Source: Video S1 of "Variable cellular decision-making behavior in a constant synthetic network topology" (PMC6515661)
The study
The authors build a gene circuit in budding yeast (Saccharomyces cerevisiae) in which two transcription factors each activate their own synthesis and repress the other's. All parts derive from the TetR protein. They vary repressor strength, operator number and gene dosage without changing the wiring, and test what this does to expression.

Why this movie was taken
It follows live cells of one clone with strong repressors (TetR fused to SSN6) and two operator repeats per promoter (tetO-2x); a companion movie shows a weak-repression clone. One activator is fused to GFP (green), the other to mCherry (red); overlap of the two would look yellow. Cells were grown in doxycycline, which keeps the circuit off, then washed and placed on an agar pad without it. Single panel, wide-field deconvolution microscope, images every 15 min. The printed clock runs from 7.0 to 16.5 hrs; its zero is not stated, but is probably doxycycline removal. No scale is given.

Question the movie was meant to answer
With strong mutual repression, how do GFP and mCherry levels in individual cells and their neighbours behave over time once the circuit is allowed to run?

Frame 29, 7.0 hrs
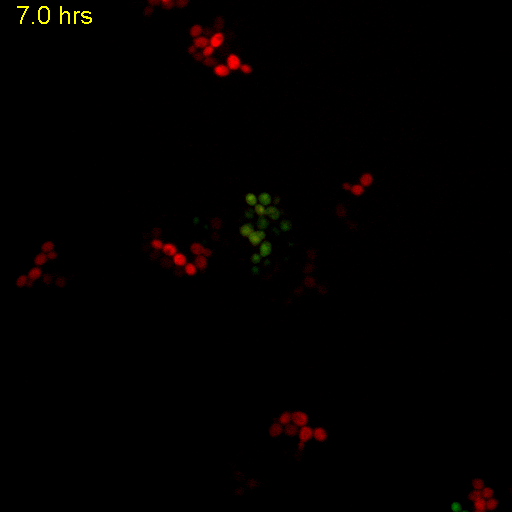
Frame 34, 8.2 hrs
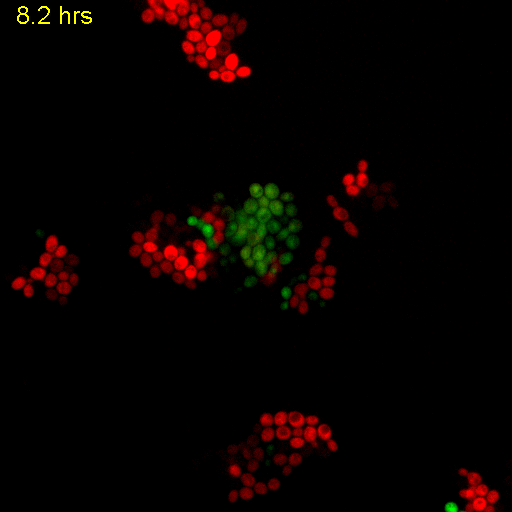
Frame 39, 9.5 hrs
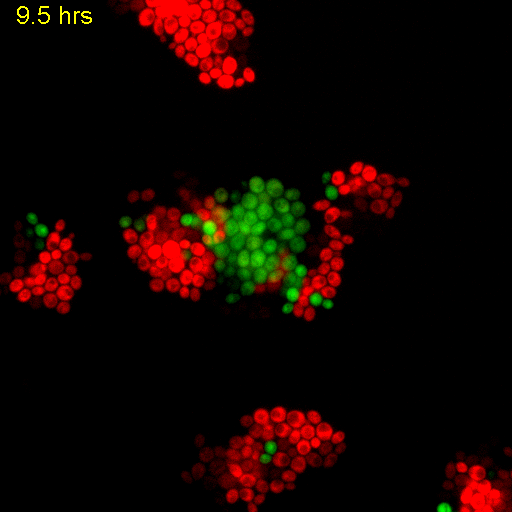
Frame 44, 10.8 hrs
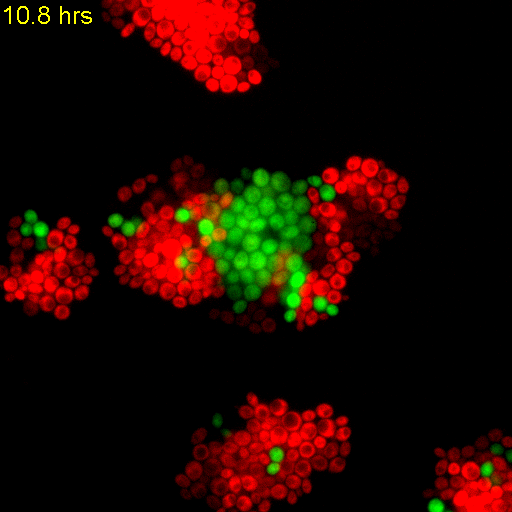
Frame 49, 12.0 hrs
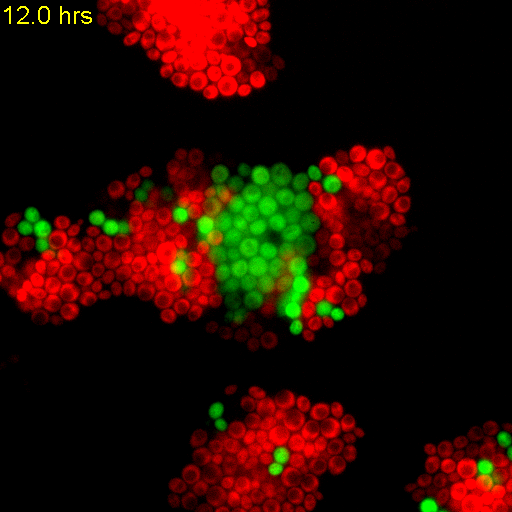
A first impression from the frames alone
Two different GFP levels: cells that passed through a mixed state settle at a lower GFP plateau than cells that went straight to GFP. The central cluster starts with both proteins, tips to GFP, then holds an intermediate and fairly uniform GFP level from about 12 to 16.5 hrs. Many scattered GFP cells that lit later, with little visible mCherry, become clearly brighter and stay so, even when touching the cluster. A simple toggle predicts one GFP-high level. Inference: the route to commitment may leave a lasting mark, such as slowly lost rival TetR-SSN6 still occupying operators. Alternatively the cluster founder may differ in gene copy, ploidy or growth. Slow division would prolong any residual repressor. All the mixed leaders come from one microcolony, so path and lineage cannot be separated here.

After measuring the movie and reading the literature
Dimmer green colony, but mixed route not the cause
In this yeast decision circuit one green microcolony ends dimmer than most scattered green cells, but inside it cells with and without early red protein end equally green, so the visible mixed state does not explain the dimness.

Do cells that briefly make both proteins of a mutual-repression circuit end with less GFP than cells that switch straight to green? Two tests that would settle this cannot be run here: unsaturated GFP concentration, and repetition across several mixed-start microcolonies. There is one such cluster (N=1).

The contrast itself is real. At frame 54 the cluster's median is 169 (n=46) and the scattered cells' 217 (n=42, 18 of them heavily clipped). It is present before the focus change between frames 49 and 50. The cluster's leaders do start with both colours and lose red. But there are not two clean plateaus: both groups are broad and overlap, and the gap shrinks by the last frame (158 vs 180).

The proposed cause is not supported. The first reader thought path and lineage could not be separated, yet the cluster core holds both yellow and almost purely green cells. Followed from frame 36, 7 low-mCherry core cells end at 174 and 11 mixed ones at 176 (p=0.86). None of 12 analysis variants shows an effect (p 0.49-1.00). A separate tracker agrees (rho -0.12, n=14). One isolated mCherry-free cell also levels off at 153-174, although its partner goes brighter. Small numbers mean a modest effect could be missed, and green-only core cells could be daughters of mixed ones carrying unseen repressor.

Green-only core cells are instead dimmer than green-only scattered cells (174, n=7, vs 215, n=15), pointing to the microcolony. That support is moderate: 6 of 12 variants reach p<0.05.

Why this microcolony is dimmer is untested or unresolved. I first favoured growth dilution. The weak-repression movie hints at it, but with only 5 colonies (rho -0.6, p=0.28). The direct check went against it: in frames 36-48 detected cells rose 1.2-fold in the cluster and 1.75-fold in scattered families. Scattered cells also gain GFP faster, so synthesis may differ. A founder-specific genetic difference remains possible. Two red colonies with no green also differ in brightness, though clipping and thickness contribute.

The source paper shows the contrast in Fig. 2B without comment, and its flow plots show a broad GFP-high cloud rather than two evident levels. The nearest history-dependent circuit result I opened concerns which state is reached, not a level within one.

Verdict: a real but display-limited difference between one microcolony and scattered cells; the route-memory reading is not supported, and the cause is open.

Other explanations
1. Passage through a mixed state leaves a lasting mark (reader). For: the mixed leaders are all in the dimmer cluster. Against: 0 of 12 within-core comparisons show an effect; 1 mCherry-free isolated cell also plateaus at 153-174. Green-only core cells may be daughters of mixed ones, so an unseen inherited repressor is not excluded. 5%.
2. Growth and dilution. For: in the weak movie the 2 slowest-expanding of 5 colonies are brightest (1.57x, 1.64x; GFP 155, 136), but rho=-0.6, p=0.28, not significant. One pair divides little to frame 48 (2 to 2). Against: the counts above run the other way. 10%.
3. Founder genetic change (copy number, ploidy). For: this microcolony lights first and is nearly all green; copy number differs between clones. Against: cells within a colony are called genotypically identical. Not testable. 15%.
4. Display, focus or optics. For: clipping, single plane, focus step. Against: gap precedes the step, and crowding should add haze to the cluster. 10% as main cause; it can make the groups look more discrete.
Rivals 2 and 3 are possible causes of the microcolony difference, so they overlap the favoured reading.

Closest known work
Nearest: PMC6515661 (source, opened): same field shown in Fig. 2B and a broad GFP-high cloud; differs in not comparing cluster with scattered cells or early mCherry with late GFP. What is left as new is only that small comparison, and it is negative.
PMC5388541 (opened): mutual inhibition with auto-activation in E. coli; history selects which state is reached, not the level within one state.
PMC9518899 (opened): theory in which growth dilution and circuit burden create extra states; no yeast single-cell data, and dilution was not supported here.
PMC7876269 (opened): isogenic yeast microcolonies vary in growth; initial TSL1 level did not predict it; no circuit.
PMC10853785, PMC4109741 (abstract openings only): growth feedback on circuits; transient toggle behaviour in a model.

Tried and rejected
My first cause, less dilution in slow scattered cells, was tested and came out against; lowered to 10%. A nearest-peak tracker kept only 3 cluster cells back to frame 33; replaced by template tracking. Seeded disc tracks merged FL2-FL4 early and chain1/chain2, so only isolated cells were used. Cluster count rises 2 to 15 in frames 24-30, too fast for division alone, so siblings are lighting up. Segmentation at frame 67 fused interior cells. Some tracks fall to 40-90 and are probably lost; results hold with and without them. Early GFP did predict late GFP in the cluster in one tracker (rho 0.63, n=14), while mCherry did not.

